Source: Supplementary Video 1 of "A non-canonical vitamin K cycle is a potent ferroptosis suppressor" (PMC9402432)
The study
The authors examine how vitamin compounds, including forms of vitamin K, and the enzyme FSP1 bear on lipid peroxidation and ferroptosis (an iron-dependent form of cell death), using cultured cells, biochemical assays and mice.

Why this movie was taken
It shows human fibrosarcoma HT-1080 cells given RSL3, an inhibitor of the enzyme GPX4, which counteracts lipid peroxidation. No vitamin K is mentioned for this movie; a companion movie (Video 2) shows cells given RSL3 plus MK4, a form of vitamin K. The methods give 0.5 µM RSL3. Imaging was on a Nanolive 3D Cell Explorer at 37 °C and 5% CO2. No dye or fluorescent marker is mentioned; this type of microscope is normally label-free, with grey level reflecting refractive index (general knowledge, not stated in the paper). Single greyscale panel with black side borders. The caption gives 0 to 8 h after RSL3 addition; the methods give one image per minute, but the file has about 266 distinct frames, so the interval between them is uncertain. No clock or scale bar is visible in the first and last frames.

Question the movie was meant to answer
What happens, if anything, to the shape and internal appearance of the cells during the hours after RSL3 is added?

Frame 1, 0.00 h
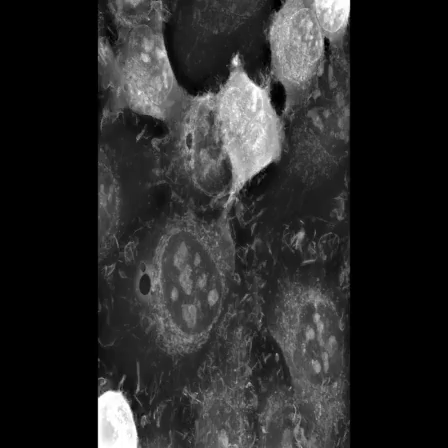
These are HT-1080 fibrosarcoma cells growing as an adherent, crowded layer, seen without any label, so contrast comes mainly from how densely each compartment is packed with protein and lipid. Their membranes are rich in polyunsaturated phospholipids, which iron-driven radical chemistry can oxidise in a self-propagating chain. GPX4 normally stops this by using glutathione to reduce lipid hydroperoxides to harmless alcohols, while FSP1 provides a parallel defence by regenerating radical-trapping antioxidants. RSL3 disables GPX4, so the experiment asks whether the remaining defences can keep the membranes intact.

At the start, most cells look structurally intact. The large spread cell below the centre has a smooth oval nucleus with several dense nucleoli, ringed by granular, organelle-rich cytoplasm, and its nuclear boundary is unbroken. Fine threads in the thin peripheral cytoplasm are probably mitochondria, though some could be surface protrusions or retraction fibres. A compact, denser cell with tapered ends lies against a flatter neighbour, and a very dense one sits at the edge of the layer in view; they may be thicker, less spread, or preparing to divide, and one frame cannot tell whether either is stressed. A few smooth, low-density vacuoles are already present, so vacuoles alone will not signal RSL3 damage. No cell shows ballooning or obvious rupture yet.

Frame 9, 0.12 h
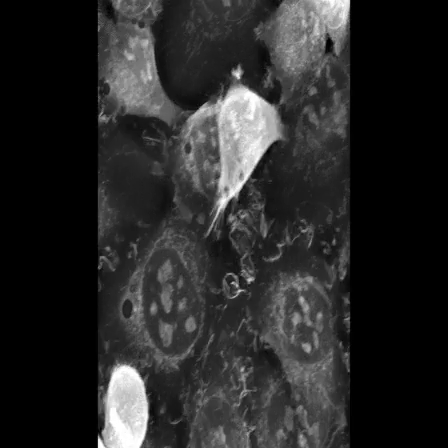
The cells are still migrating and remodelling their surfaces, with no sign yet that their membranes are failing. The compact cell draws its rear into a longer, narrower tail that frays into retraction fibres, as expected when actomyosin pulls a cell body away from adhesions that have not yet released. Its flat neighbour is partly exposed. A few small vacuoles now show in the tail and in upper-left cells, too few to call damage.

The peripheral threads reshape completely between successive frames, under a minute apart, and near the tail some curl into loops and rings. I earlier favoured mitochondria, but this rapid turnover makes actin-driven dorsal ruffles more likely; the rings may be ruffles closing into macropinocytic cups.

The large spread cell shifts sideways, but its nuclear boundary, nucleoli and main vacuole persist. The dense edge cell, now mostly in view, stays smooth and oval; it is too dense for its nucleus or any condensed chromosomes to be made out. Any lipid peroxidation so far has not visibly altered cell structure.

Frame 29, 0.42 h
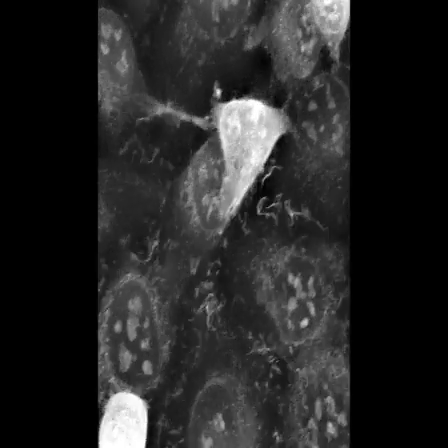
The compact cell forms vacuoles and loses them again while crawling, so its vacuoles so far are reversible. Low-density vacuoles gather in the tail by 0.18 h as the fibre-tipped tail retracts into a blunt rear, then lie deeper in the cell body by about 0.24 h. They shrink from 0.35 h and are almost gone as the rear tapers out again. They arose beside the ruffling and moved inward, so they are probably macropinosomes that condensed as water and solutes left them. Early osmotic stress is possible, but this recovery argues against progressive membrane failure. The flat neighbour's vacuole fades too.

The upper-left cell pulls away, and the broad edge linking it to this pair narrows to a frayed strand. This is probably a trailing process held by adhesions that resist actomyosin pulling. The peripheral threads keep reshaping, which still fits ruffles.

The large spread cell drifts sideways with its nucleus and nucleoli intact. The dense edge cell keeps its smooth, uniformly dense outline, with no nucleus resolved. No ferroptotic ballooning is visible yet.

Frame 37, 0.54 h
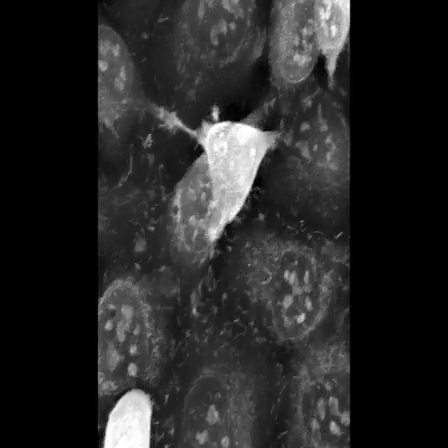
The cells still hold shape and keep their motility machinery working, so RSL3 has not yet caused visible membrane failure. The compact cell and its flat neighbour move together away from the upper cells, suggesting they are mechanically coupled or that one lies over the other. As they go, the compact cell's tail shortens into a thicker stub, and the corners of its broad end sharpen where it meets the strand to the upper-left cell and, opposite, its right-hand neighbour. This looks like adhesions resisting actomyosin pull. A thin sheet also appears behind the broad end and widens toward the upper-right cells; it is probably a lamella, though its owner is unclear.

The compact cell's vacuoles have not come back in any number, supporting reversible fluid uptake. The long curled threads beside its tail give way to shorter pieces, but they change so quickly that I would not yet infer declining ruffling. Nuclear outlines and nucleoli persist in the spread cells, and the dense edge cell only tapers at its tip. No cell balloons.

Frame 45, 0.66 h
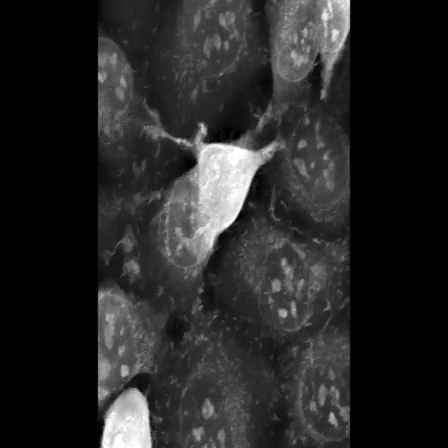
The compact cell is still actively contracting and moving, and its broad end now behaves as its trailing side. That end pulls away from the upper cells while the narrow end shortens and blunts, so the body becomes stubbier. I earlier called the narrow end the rear, but for this interval the stretched attachments are at the opposite side. There the strand to the upper-left cell thins, the arm toward the right-hand neighbour lengthens, and the sheet toward the upper-right cells becomes a narrower, frayed bridge. Adhesions probably hold these processes as actomyosin pulls the body away. A small upright protrusion beside the upper-left strand also lengthens.

The narrow end withdraws enough to reveal more of the flat neighbour's nucleus, whose boundary and nucleoli are intact. Threads briefly curl into loops again, so ruffling continues. Low-density patches open beside the dense edge cell and above the bottom spread cell, probably thin cytoplasm or intercellular gaps, although vacuoles are possible. No ballooning is visible.

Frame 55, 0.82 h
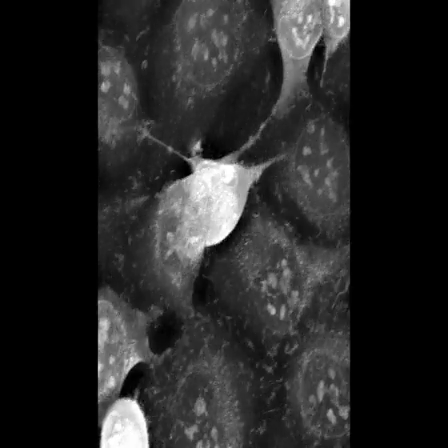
The compact cell is rounding up under tension. Its narrow end finishes withdrawing into a smooth convex edge, while three processes still tether its broad end. The one to the upper-left cell tightens into a straight, beaded thread, and the arm toward the right-hand neighbour thins. The upper-right bridge narrows to a cord continuous with that cell's tapering cytoplasm, so the sheet I could not assign probably belongs at least partly to the upper-right cell. Actomyosin contraction against persistent adhesions would explain this; early mitotic rounding or stress is possible, but no condensed chromosomes are identifiable. Dense, granular contents gather into the rounded body, leaving a smoother, less dense margin near the right-hand arm.

The patch above the bottom spread cell enlarges and a second opens beneath the compact pair, both between cells, which favours intercellular gaps over vacuoles. The dense edge cell also draws back, widening its gap. Nucleoli persist, although some nuclear outlines are fainter, perhaps from focus or overlap. No cell balloons.

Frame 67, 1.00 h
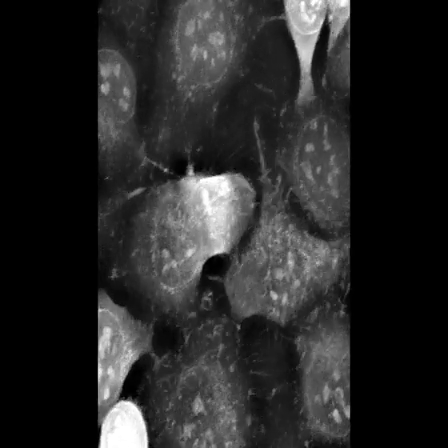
The compact cell is losing its tethers and flattening, which corrects my reading of progressive rounding and weakens mitotic entry as an explanation. The bridge to the upper-right cell thins to a thread and disappears, while that cell draws its tail into a narrow, blunt stalk. The arm toward the right-hand neighbour then shortens into the body, and the strand to the upper-left cell fades to broken remnants. As tension is released, the compact cell's right margin broadens into thinner, less dense cytoplasm; its flat neighbour also spreads, exposing its intact nucleus and nucleoli.

The spread cell on the pair's lower right does the opposite. Its cytoplasm becomes denser and its lower edge sharpens and retracts, opening a wide gap, probably as contraction thickens it. Fine processes gather at its upper end, including a long thread that could be a new protrusion or a leftover tether. Its nucleoli persist, though its nuclear outline is hard to trace. This could be ordinary motility or early stress; no cell balloons.

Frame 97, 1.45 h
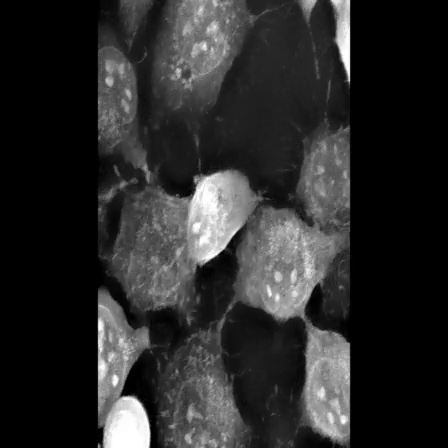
The cells are now withdrawing from one another across the whole layer and their surfaces are quietening, the first changes shared widely enough to suggest a common cause. The lower-right spread cell pulls in its upper processes and becomes rounder and denser, the top cell gains a sharp edge, and the bottom spread cell and its right-hand neighbour draw back from a widening gap. The upper-right cell retracts its stalk, leaving two fine retraction fibres. Turnover of the thread-like ruffles has fallen to little more than a third of its level in the first quarter hour. Cells given RSL3 with MK4 and imaged the same way keep ruffling at a steady rate and stay spread, so imaging stress is an unlikely cause. Early lipid-peroxidation damage that favours contraction over protrusion is probable, though crowding could contribute.

The compact cell briefly re-tethers on its right, then narrows and exposes more of its flat neighbour, so the flattening I described did not last. Its nucleoli become distinct, further weakening mitotic entry.

In the lower-right cell, threads give way to fine granules around the nucleus, perhaps fragmented mitochondria or simply thicker cytoplasm. In the top cell, a vacuole ringed by dense granules forms beside the nucleus, possibly endolysosomes or lipid droplets. Visible nuclei remain intact, and no cell balloons.

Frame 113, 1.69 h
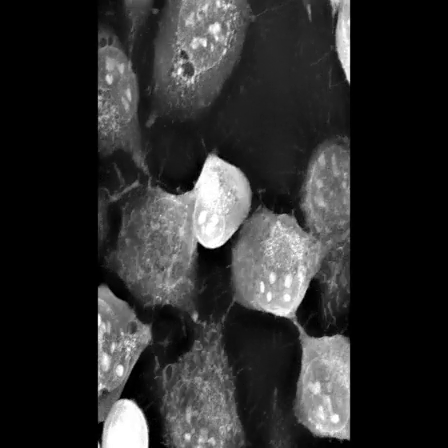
The cells keep contracting, and several now accumulate vacuoles, the first internal change shared between separated cells. The top cell's perinuclear vacuole enlarges and gains a companion, while small vacuoles appear in the upper-left cell and near the tip of the lower-left cell. Endolysosomal swelling or macropinocytosis could produce them. Early oxidative or osmotic stress is possible, but the compact cell cleared similar vacuoles, so persistence matters.

The compact cell draws its lower end into a smooth curve and shifts toward the top cell. Its intact nucleus and nucleoli become clear at that end, making mitotic entry unlikely. In the lower-right cell, scattered granules gather into a compact cluster beside the nucleus, leaving a smoother flank. Organelles collected along microtubules toward the centrosome would explain this, probably as the cell contracts or repolarises.

The junction between that cell and its bottom-right neighbour narrows to a tether, while the upper-right cell loses its retraction fibres and becomes a smoother oval. No cell balloons or ruptures.

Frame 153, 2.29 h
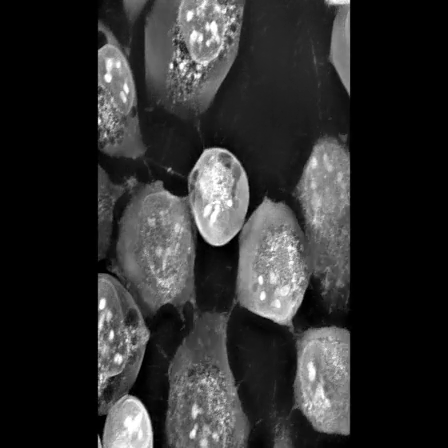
Vacuolation and organelle collapse now spread through separated cells, favouring a shared RSL3 response over local motility. Cells given RSL3 with MK4 and imaged the same way stay spread and ruffling at this time, and one of them has completed division, so imaging stress alone does not explain the change. In the top cell, the large vacuoles give way to many small ones among dense granules around the nucleus. The compact cell gains peripheral vacuoles by 1.89 h that persist and enlarge, unlike those it cleared earlier. Swollen endolysosomes or ER could form the vacuoles, and the granules may be lysosomes or lipid droplets.

The bottom and lower-right spread cells lose most surface threads, while their granular contents condense around the nucleus, leaving smooth, organelle-poor cytoplasm. Thread turnover across the layer is down to about a quarter of its starting level, so actin ruffling is probably failing as organelles retract.

The lower-left cell bulges into a smooth convex outline with pale compartments beneath it. The compact and dense edge cells round or lose density, exposing internal detail. Water entry through ion-leaky, peroxidised membranes could explain this, but thinning is possible. Nuclei and cell outlines remain intact; none has ruptured.

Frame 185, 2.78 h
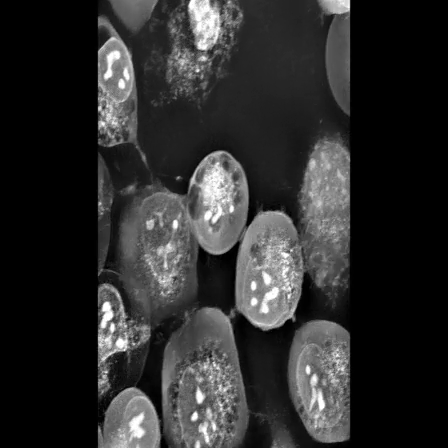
The first cells now die by losing plasma-membrane integrity. The top cell, already packed with vacuoles and granules, abruptly loses its smooth cytoplasm between 2.46 and 2.54 h, leaving a shrunken, dense nucleus among granular organelle remnants. The lower-left cell follows between 2.70 and 2.78 h: its cytoplasm fades nearly to the density of the medium inside a faint, persistent outline, while its nucleus contracts. Soluble protein escaping through a breached membrane explains such sudden loss. Neither nucleus visibly fragments, and no apoptotic bodies form, which fits ferroptotic lysis. The lower-left cell's earlier bulging now looks more like swelling before rupture.

The surviving cells are moving toward the same state at different rates. The bottom and lower-right spread cells become smooth, blunt ovals; vacuoles crowd around the bottom cell's nucleus, and those in the compact cell enlarge. The small cell at the lower left pales and broadens, exposing its nuclear outline. Water entry through ion-leaky, peroxidised membranes probably drives this, with differing antioxidant or iron levels perhaps setting the timing.

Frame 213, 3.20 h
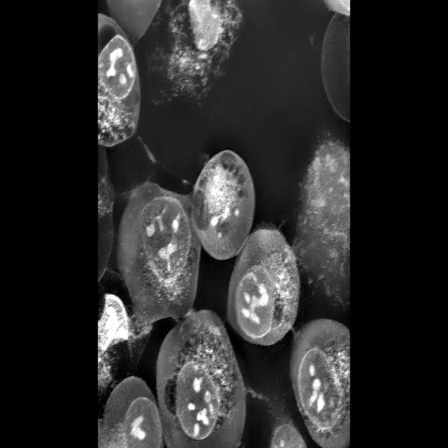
Between ruptures, the surviving cells keep rounding and vacuolating, and none of them clearly lyses in this interval. In the lower-right spread cell, a low-density vacuole opens beside the nucleus by 2.85 h, grows until about 3.0 h and persists, while the rough margin becomes a smooth oval. The bottom cell also keeps a vacuole against its nucleus. Nuclear envelopes stand out more clearly in these cells and the flat neighbour, perhaps because organelles shift aside and swelling dilutes the cytoplasm, although focus could contribute.

The pale cell at the upper-right edge broadens and loses density gradually, staying inside a thin intact outline. Slow water entry, probably through ion-leaky membranes, would explain this better than sudden rupture.

After lysis, the lower-left cell's nucleus becomes uniformly dense, obscuring its nucleoli, while its ghost outline disappears. Chromatin is probably collapsing without visible fragmentation. The top cell's organelle remnants persist. The upper-left cell loses its web to the flat neighbour, leaving a retraction fibre.

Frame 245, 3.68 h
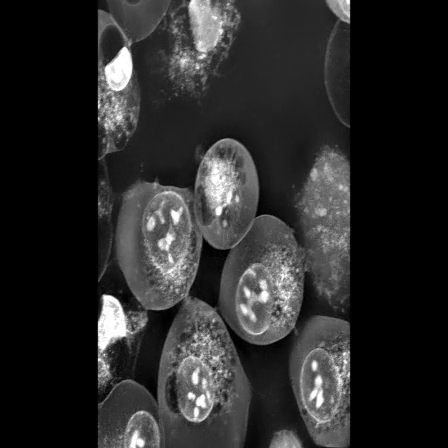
The upper-left cell now dies, while its neighbours keep swelling towards the same end. Its nucleus is intact with distinct nucleoli until about 3.44 h, then becomes denser and collapses by 3.61–3.68 h into a compact wedge against a persistent vacuole. The cytoplasm around its granules loses density inside a faint outline, so soluble protein has probably escaped through a breached membrane. As in the earlier deaths, the nucleus condenses without visible fragments.

The lower-right spread cell enlarges steadily as its smooth cytoplasm pales, while its nucleus barely changes size and its organelles stay clustered beside it. This fits water entering mainly the cytoplasm, probably through ion-leaky, peroxidised membranes, although flattening could contribute. Its perinuclear vacuole shrinks from about 3.37 h and nearly vanishes, so my description of it as persistent no longer holds; vacuole growth is not a necessary step in swelling. The flat neighbour withdraws its lower corners into a smooth oval, and the bottom cell loses its side process, consistent with failing adhesion.

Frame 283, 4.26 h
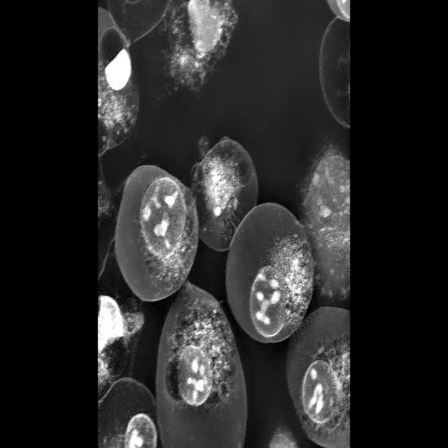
The compact cell now lyses after staying a smooth, closed oval for most of this interval. Within about two minutes, near 4.22 h, its cytoplasm abruptly loses density and its upper-left margin becomes irregular, yet a faint outline, granular organelles and fine filaments remain. Soluble protein has probably escaped through a breached membrane while cytoskeleton-bound material stayed behind. The filaments, faintly visible beforehand, are probably cytoskeletal bundles. Overlying granules hide its nucleus, so nuclear condensation cannot be judged here.

Two other cells empty slowly instead. The pale cell at the top-left edge fades to a near-transparent ghost by about 4.0 h, and the small cell at the lower left, once the dense edge cell, sinks to the density of the medium by the end of the interval while its outline stays rounded. Gradual leakage would explain this better than a burst. Contact alone does not trigger immediate rupture: the flat neighbour and lower-right spread cell touch the compact cell but keep their cytoplasm and nucleoli. Both become smoother ovals, and the lower-right cell enlarges by more than a quarter in outline area and pales further, consistent with continued water entry and cytoskeletal weakening.

The already dead upper-left cell's nucleus becomes smaller and uniformly dense without fragmenting, so chromatin continues compacting after lysis.

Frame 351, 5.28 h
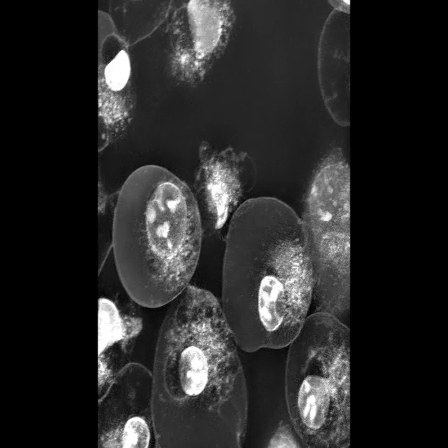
The remaining cells now fail in two ways, abruptly or by gradual leakage. The bottom-right neighbour stays closed until about 5.24 h, then loses cytoplasmic density within roughly two minutes as the cavity beside its nucleus widens, which fits sudden escape of soluble protein through a breached membrane.

The lower-right spread cell declines more slowly. Between about 4.3 and 4.7 h its nucleus shrinks and densifies while the cytoplasm loses about half of its remaining density above the medium. Its outline grows by less than a tenth over the same time, so leakage of contents fits better than dilution alone. The lower margin bulges by 4.77 h, probably where the cortex has weakened. The bottom cell does the same slightly later: its nucleus condenses, obscuring its nucleoli by about 4.77 h, as its cytoplasm fades inside a persisting outline. Chromatin compaction therefore need not wait for sudden emptying; ionic imbalance or slow leakage could drive it.

The compact cell's ghost mostly collapses by 4.42 h, exposing a dense streak that is probably its nucleus. The flat neighbour retains distinct nucleoli and a closed outline, but its cytoplasm pales by about 40% as it widens slightly, so it is swelling or leaking on its own schedule.

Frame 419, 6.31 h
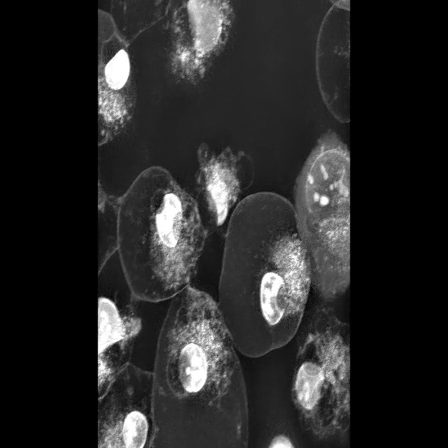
The flat neighbour, which had held its cytoplasm and nucleoli longest among the central cells, now lyses. Its smooth oval stays closed until 5.63 h; by 5.80 h the cytoplasm has paled sharply and the nucleus has begun to shrink, compacting by 6.14 h into a dense body that hides the nucleoli. Soluble protein has probably escaped through a breached membrane, with the changed ionic environment then collapsing the chromatin; here the two overlap closely, unlike in the slowly leaking cells. Its persistent outline slackens into an angular shape drawn toward remaining attachments, as expected when internal pressure is lost. The small cell at the lower left slackens similarly.

The bottom-right neighbour loses its continuous outline by 5.80 h, leaving a nucleus among organelle remnants. The lower-right spread cell and bottom cell hardly change, so a leaky state can last for hours. The right-edge cell still keeps dense cytoplasm and nucleoli, but smooths into an oval, resembling the flat neighbour before it failed.

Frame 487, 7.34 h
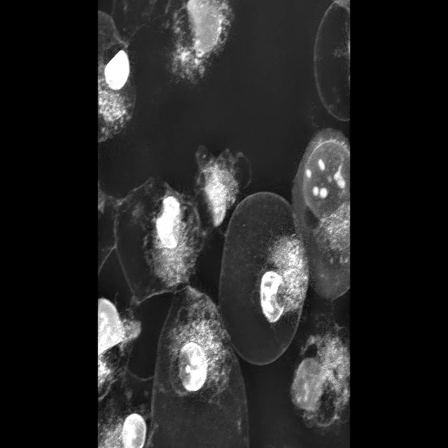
The right-edge cell, the last in view with dense cytoplasm, now gains internal changes its neighbours also showed, without rupturing. A low-density vacuole opens between its nucleus and organelles by about 6.55 h, then enlarges and persists, while its scattered granules draw together beside the nucleus, leaving smoother cytoplasm toward its lower end. Its nuclear envelope and nucleoli remain sharp, its outline stays closed and its cytoplasm shows no sudden loss of density; delayed peroxidation, perhaps from stronger residual defences, is one possible reason.

The pale cells now separate into two mechanical states. The flat neighbour's upper margin sinks progressively and its outline becomes a slack polygon held at its attachments, as expected of a breached membrane that cannot hold pressure. The lower-right spread cell instead smooths its lobed lower margin into a taut oval and lengthens slightly around its condensed nucleus. Its cytoplasm stays steadily denser than the medium and the neighbouring ghost, so after its earlier partial leak it probably still holds back large molecules and remains osmotically swollen.

The bottom-right neighbour's condensed nucleus now fades and loses its sharp nucleoli without fragmenting. Chromatin is probably loosening or leaking out after lysis, so condensation is not always the final nuclear state.

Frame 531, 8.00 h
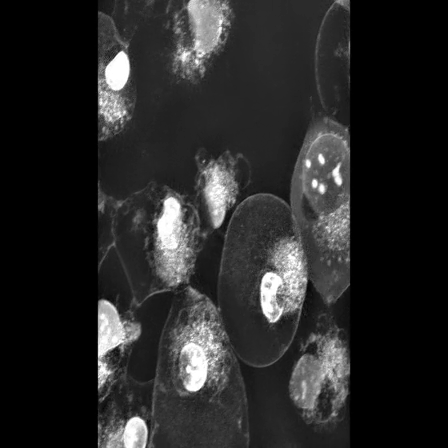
The right-edge cell is still intact and able to change shape, so the vacuole and organelle clustering it shared with its neighbours have not committed it to rapid lysis. Its upper end pushes out toward the ghost above, gaining corners and fine surface projections from about 7.56 h, while its rounded lower end tapers to a point by 8.00 h. Renewed actin-driven protrusion and adhesion probably explain this respreading; passive pulling by old attachments is possible, but would not readily produce the new projections. The vacuole beside its nucleus persists, yet the cytoplasm keeps its density and the nuclear envelope and nucleoli stay sharp. Residual antioxidant defence could explain its survival, though the movie cannot test that.

The flat neighbour's ghost keeps slackening, whereas the lower-right cell remains a taut, pale oval. Most condensed nuclei stay dense and none visibly fragments, while the bottom-right neighbour's continues to fade. By 8 h, RSL3 exposure has therefore ended in swelling or lysis for nearly every cell in view, at very different times.

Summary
HT-1080 cells depend on GPX4 to detoxify lipid hydroperoxides in their membranes. With GPX4 blocked by RSL3, peroxidation can spread until membranes leak ions, take in water and fail, although this movie shows only the structural outcome. For about the first hour the cells stayed mobile, with ruffles, tethers and vacuoles that could clear. From 1.0 to 1.5 h they withdrew from one another as ruffle turnover fell to little more than a third of its starting level. By 2.29 h separated cells had lost surface threads, gathered granular organelles around the nucleus, gained vacuoles and become smooth ovals. Sudden emptying was asynchronous: the top cell at about 2.5 h, the lower-left at 2.7 h, the compact cell at 4.2 h, and the bottom-right neighbour at about 5.25 h. The upper-left cell emptied at about 3.5 h and the flat neighbour at about 5.8 h, each over some minutes. The small lower-left and top-left edge cells faded to ghosts by about 4.2 h, and the lower-right and bottom cells paled gradually inside persisting outlines. Nuclei condensed without visible fragmentation, and at least one later faded. By 8.00 h only the right-edge cell clearly kept dense cytoplasm and distinct nucleoli. These times derive from frame number.

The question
After RSL3, the cells first retract and lose ruffles, then round into smooth ovals with vacuoles and clustered organelles. Their cytoplasm then pales, suddenly or slowly, and their nuclei shrink into dense bodies. Ghost outlines or organelle remnants are left, without apoptotic-type fragments. The movie answers the descriptive question clearly: compare 0.66 h (spread, intact), 2.29 h (rounded, vacuolated), 4.26 h (swollen and lysed cells side by side) and 8.00 h (nearly all altered). The companion movie helps with cause: cells given RSL3 plus MK4 keep ruffling for 8 h, one divides, and no lysis or ghost was seen in the times examined, although some cells become compact with open gaps in the last hour. FSP1 reduces vitamin K to a hydroquinone that stops lipid peroxidation (PMC9708954), so this rescue favours ferroptosis over imaging stress. Neither movie shows RSL3-free cells or carries a lipid-peroxidation or permeability probe, and cells are few, so the mechanism is supported rather than proven.

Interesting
1. The lower-right cell lost about half of its remaining cytoplasmic density at 4.3–4.7 h, yet stays a taut, pale oval denser than the medium to 8.00 h, whereas the flat neighbour's ghost slackens. Partial leakage and final rupture may be separable, perhaps through pores a few nanometres wide (PMC8167089) followed by NINJ1-driven rupture, shown in macrophages and fibroblasts (PMC10987646); NINJ1 knockdown in cancer cells protected only against xCT inhibitors (PMC11489787). I am confident of the two shapes, less so of the mechanism. Test with dextrans of graded size, osmoprotectants and NINJ1 knockout.

2. Nuclei condense without fragmenting, during partial cytoplasmic loss in cells that never burst (lower-right cell, 4.3–4.7 h; bottom cell, by 4.8 h), and with or after emptying in others. The bottom-right neighbour's nucleus then fades from about 6 h. Ionic imbalance could compact the chromatin, with later loosening once the cell is open. The changes are clear, the cause a guess. Test with labelled histone, calcium and potassium sensors, an impermeant DNA dye and caspase inhibition.

3. The right-edge cell forms a persistent vacuole yet respreads after 7.56 h, while its neighbours fail hours apart. Cells may differ in FSP1, iron or lipid composition. Its survival is clear only to 8 h. Test with longer imaging, a peroxidation probe, FSP1 inhibition and single-cell FSP1 staining matched to death time.

